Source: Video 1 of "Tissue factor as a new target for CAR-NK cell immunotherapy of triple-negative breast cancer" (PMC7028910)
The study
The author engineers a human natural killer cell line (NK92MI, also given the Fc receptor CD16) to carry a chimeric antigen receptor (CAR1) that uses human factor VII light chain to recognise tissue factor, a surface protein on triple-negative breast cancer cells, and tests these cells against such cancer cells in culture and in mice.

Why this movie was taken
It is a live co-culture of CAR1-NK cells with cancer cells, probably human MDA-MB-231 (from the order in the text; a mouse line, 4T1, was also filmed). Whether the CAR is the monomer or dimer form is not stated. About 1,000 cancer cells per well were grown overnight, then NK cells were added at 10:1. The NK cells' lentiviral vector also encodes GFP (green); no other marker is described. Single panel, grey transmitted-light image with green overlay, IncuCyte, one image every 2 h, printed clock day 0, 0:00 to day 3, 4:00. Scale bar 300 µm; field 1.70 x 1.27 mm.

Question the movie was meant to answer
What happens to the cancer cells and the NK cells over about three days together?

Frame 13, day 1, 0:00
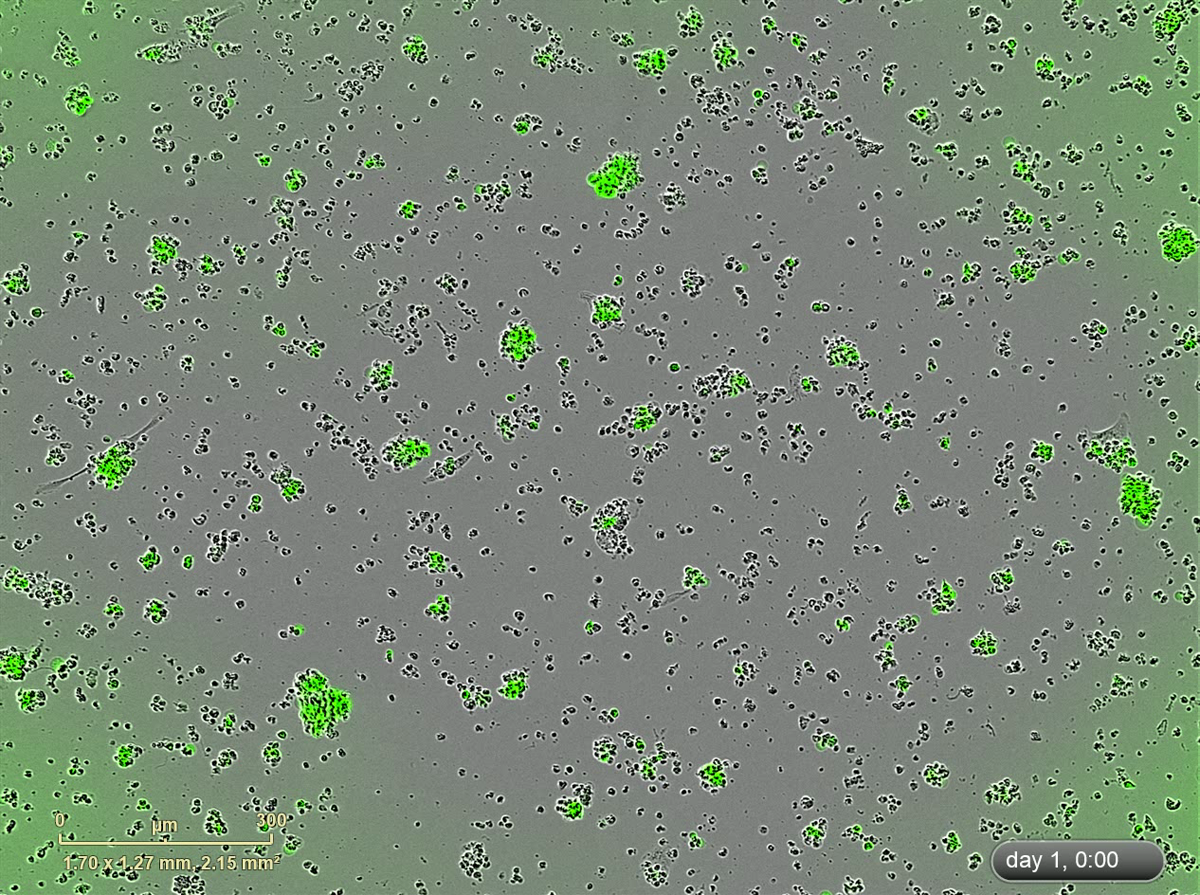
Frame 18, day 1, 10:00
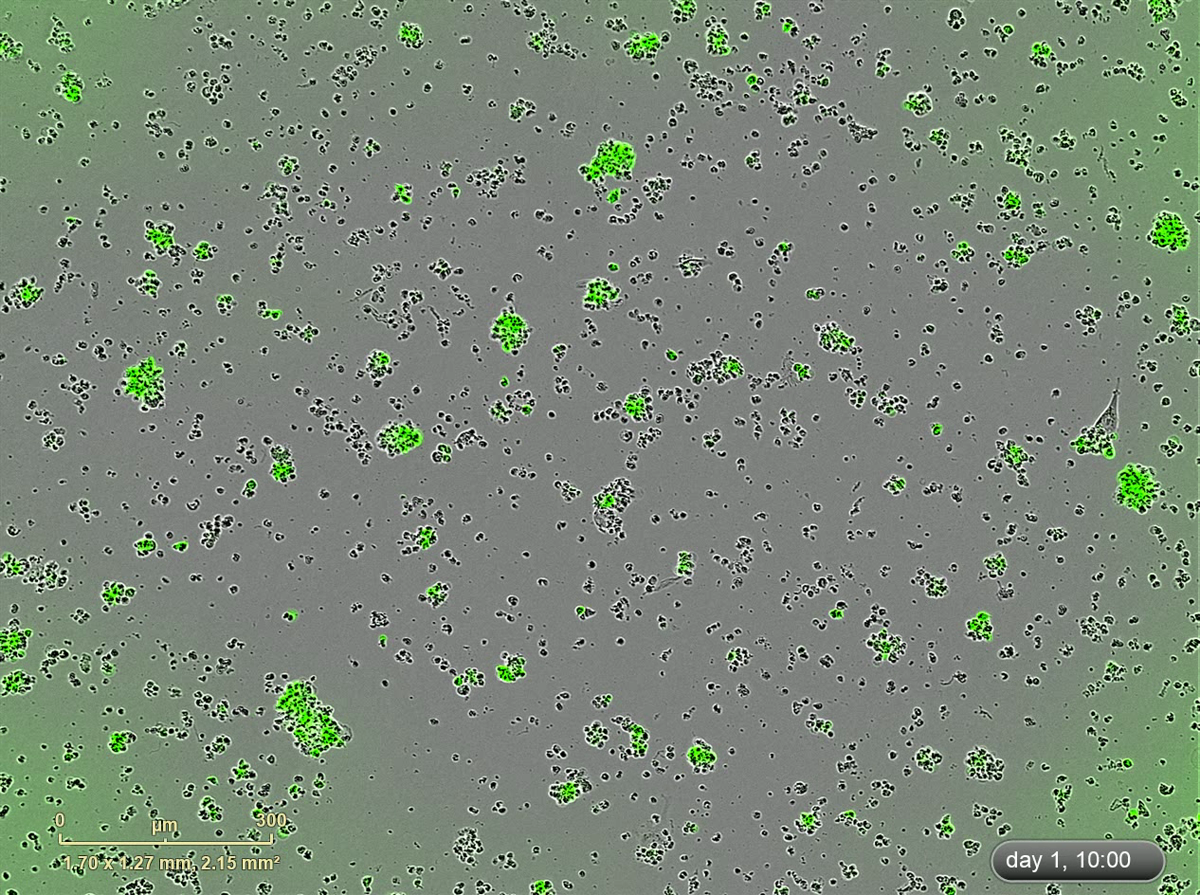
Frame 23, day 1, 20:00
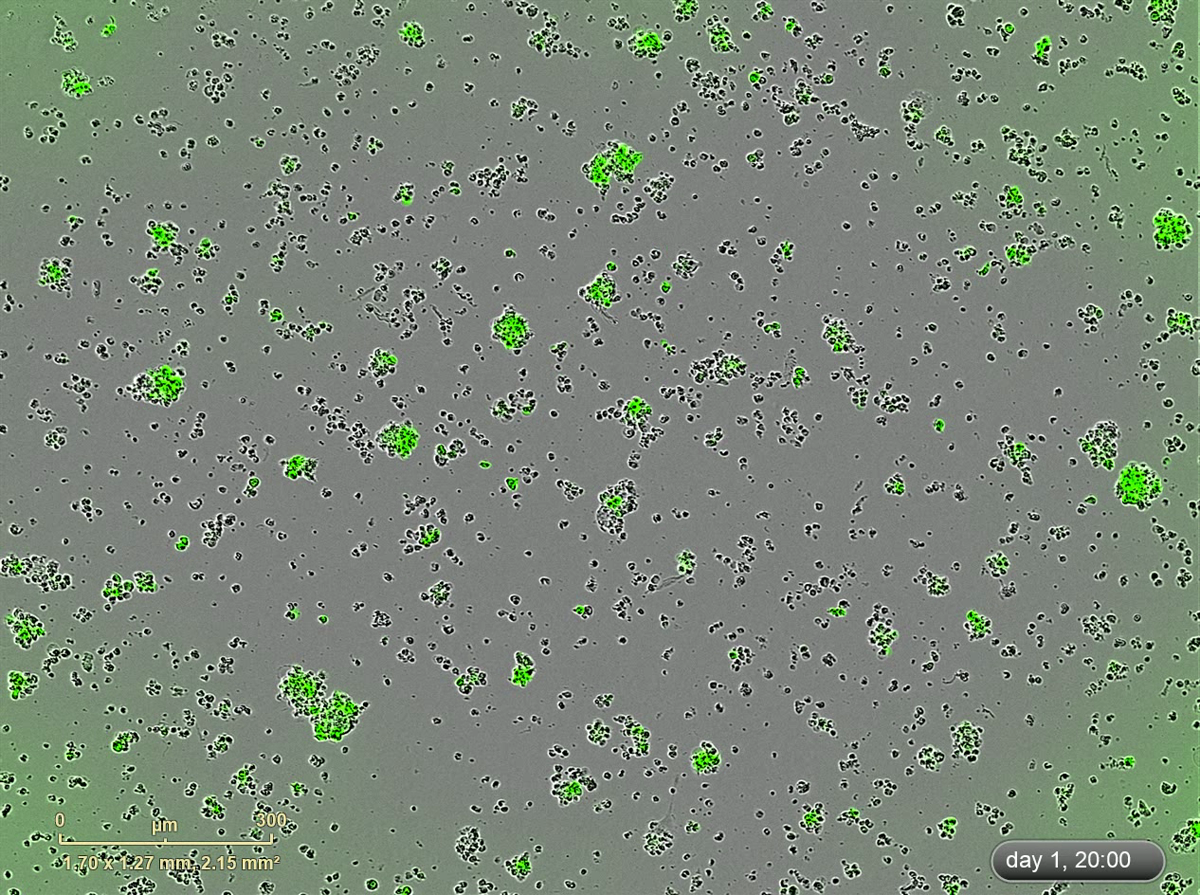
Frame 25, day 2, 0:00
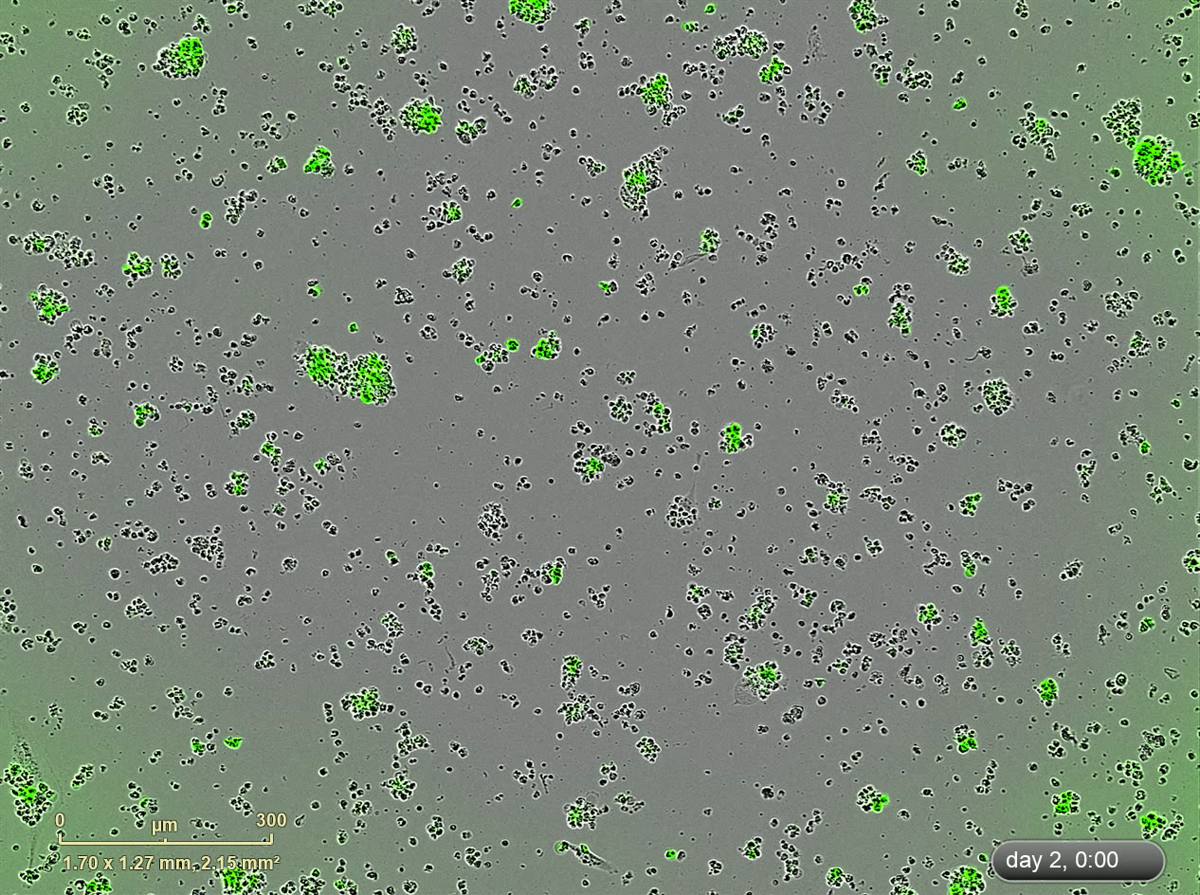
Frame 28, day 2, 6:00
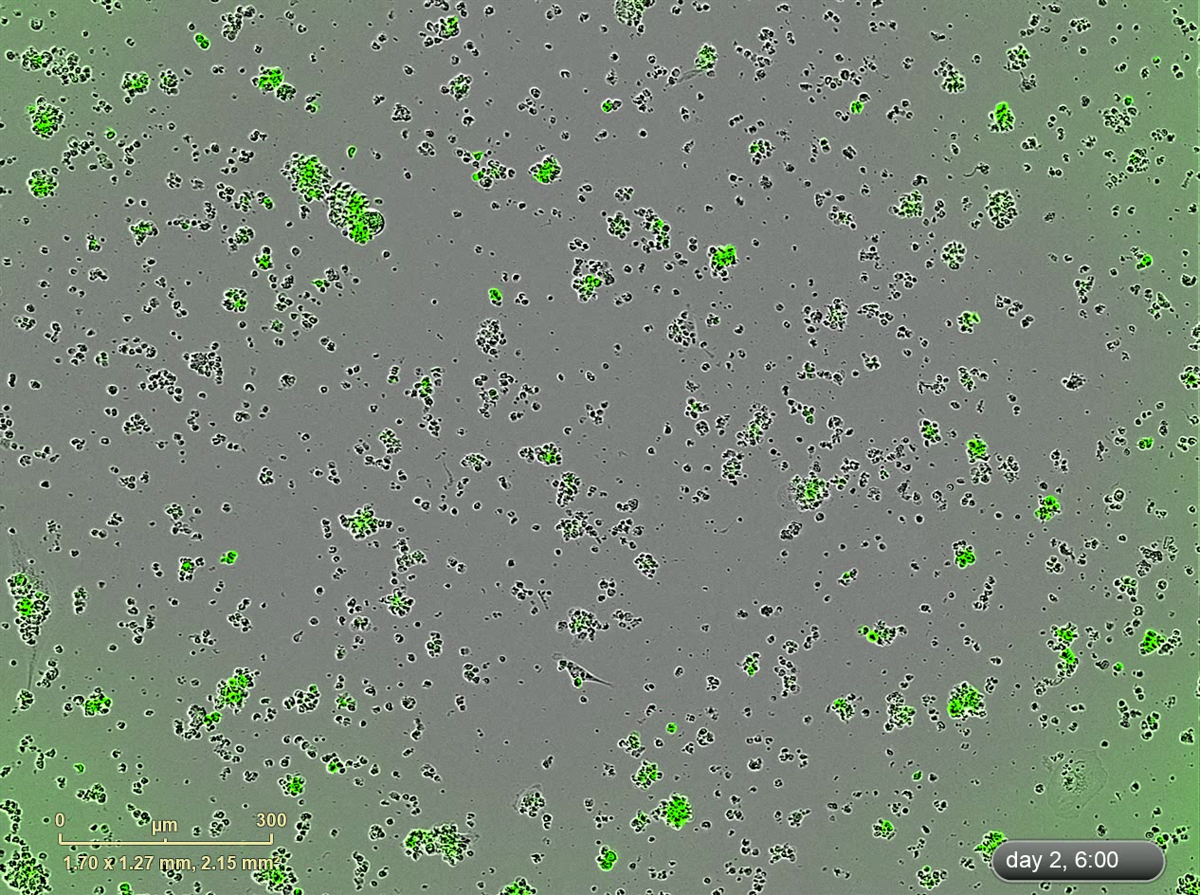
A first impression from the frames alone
A carried NK clump stops moving once its carrier cell's processes disappear, and stays parked to day 3. Seen: measured against a neighbouring clump, this clump moves about 100 µm between frames 13 and 18, while the spindle cell beneath shows one or two long processes. From frame 19 to 24, after the last process is gone, it stays within about 5-10 µm. The field at frames 38-39 largely overlaps that of frame 25, and the clump reappears in nearly the same place relative to two neighbours (rough offset differences about 15 µm or less). Inference: the cancer cell was the motor, and its loss of shape was lasting, because a simple tail retraction should have been followed by renewed crawling. This raises the chance of a slow kill after more than a day under load. It also corrects the summary: landmark clumps do allow tracking across the jumps. Alternatives: the cell is alive but immobilised under the clump, or it moved out unseen.

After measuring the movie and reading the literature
Killer-cell clump parks after its carrier retracts
In one event, a clump of engineered killer cells sitting on a spindle-shaped, probably cancerous, cell moved about 100 micrometres in ten hours, stopped after that cell's long arms were gone, and was in the same place a day later, but the film cannot show whether the cell had died.

The film has no label on the carrier and no death dye, so the first reader's central inference, a slow kill, cannot be tested with it. The test that could be run, whether clumps move when their carrier shows a process, came out mixed: 1 of 3 in this movie.

The observation itself holds. A spindle-shaped cell, probably the MDA-MB-231 target named in the supplement, lies under an NK clump near the left edge. It spreads over frames 4-10 and later moves toward the upper right with the clump on top. After registration the clump moves 103 µm between frames 13 and 18 and 5 µm between 19 and 24; 82 other aggregates move a median of 3 µm in each interval, at most 67 µm in the first. The leading arm goes first, the trailing arm shortens, and none is visible from frame 18. From frame 25 to 38 the clump is displaced 5.4 µm against a neighbour median of 3.5 µm; it is out of view at frames 26-37.

The likely motor for this clump is the cell beneath it (about 70%), from timing and from being the largest mover of 83. Several measurements go against it. The right-edge clump moved 14 µm over frames 13-18 with its process out, and the lower-left pair 14 µm net over frames 32-39. The target moved only 20 µm over frames 7-13, and its later path is 27 degrees off the arm axis. Three of three long movers inspected in the 4T1 movie have no visible carrier.

Lasting injury is less certain (about 50%). No process appears in any viewed frame from 18 to 25 or at 38-39, and the right-edge spindle cell also lost its process. But processes reappeared in 2 of 3 carriers: this one early on, and the pair at frame 32. So absence of arms is not a mark of death. The clump's interior also rearranges after arrest.

The exact event was seen in 0 of 3 other movies; the GFP-NK controls were inspected only as full-field sheets and give no usable test. Fig 3 plots bulk killing; no passage or caption read describes this event. The nearest paper opened describes accumulated sublethal hits by T cells. What remains is a single well-measured example of an NK clump apparently carried and then left in place, with an ordinary killing outcome as one of its possible endings.

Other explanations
Fate of the carrier:
1. Alive, rounded or confined under the clump, about 35%. For: this carrier had no clear process at frames 2-3, faint ones at 4-6, and was spread by 7-10; the lower-left pair shows a process at 32-39 after none at 28-31. Against: here the processless run is at least 14 h, with none again at 38-39.
2. Left unseen, about 10%. For: 2 h sampling; frames 26-37 exclude the clump. Against: no spindle cell beside it at 18-25 or 38-39.
3. Mitotic rounding, under 5%. Against: no re-spreading in 14 h.
Source of motion:
4. The clump moved by its own NK cells and stopped by chance or docking, about 25%. For: the Video 3 movers, one of which stops where it meets other clumps; weak coupling in 2 of 3 Video 1 carriers. Against: no comparable clean long move by a carrier-free large clump among the 33 tracked in Video 1; timing with arm loss.
5. Drift, jump or wrong-clump artefact, under 3%. Against: registration and unchanged neighbours.

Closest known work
PMC8410835 (opened, passages) is the nearest paper opened: CTLs kill solid-tumour cells by accumulating sublethal hits, with recovery (median 49 min for nuclear leakage; damage half-life 56.7 min). Same: a target may outlast prolonged killer contact, then die. Different: T cells, 3D, damage reporters, no large clump on a crawling target. Left as possibly new: one example of an NK clump apparently carried by a target and left in place.
PMC7028910 (source, opened, passages): same movie, general killing claim, no single-cell history.
Abstract openings only: PMC13265450 (CAR-NK-92 migration and killing), PMC8976335 (NK-92 serial killing), PMC8012622 (MDA-MB-231 actin response to NK cells), PMC12520373 (live imaging of NK killing of spheroids).
Seven searches returned no paper on a carried and stranded NK clump; limited title/abstract search, not proof of absence.

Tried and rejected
Drift or jump artefact: rejected by registration. Wrong clump at day 3: rejected by neighbours.
First segmentation had unstable area (1,050-3,070 µm²); replaced by filled outlines.
General rule "process present = clump moves": rejected as a rule, 1 of 3 carriers, and not in the target at 7->13.
Fall of clump motion in Video 3 as a replication: median step about 10 to 4-7 µm by frames 18-24, but settling and docking would give the same and Video 1 also declines; not used.
Apparent control movers at (155, 611) and (445, 467): two small clumps merging and separating, and a separate spindle cell beside a static clump.
Non-green part of the clump as the rounded carrier or dying NK cells: cannot be resolved.
Pair track before frame 31: lost by the tracker (frame 30), so no before/after displacement for it.

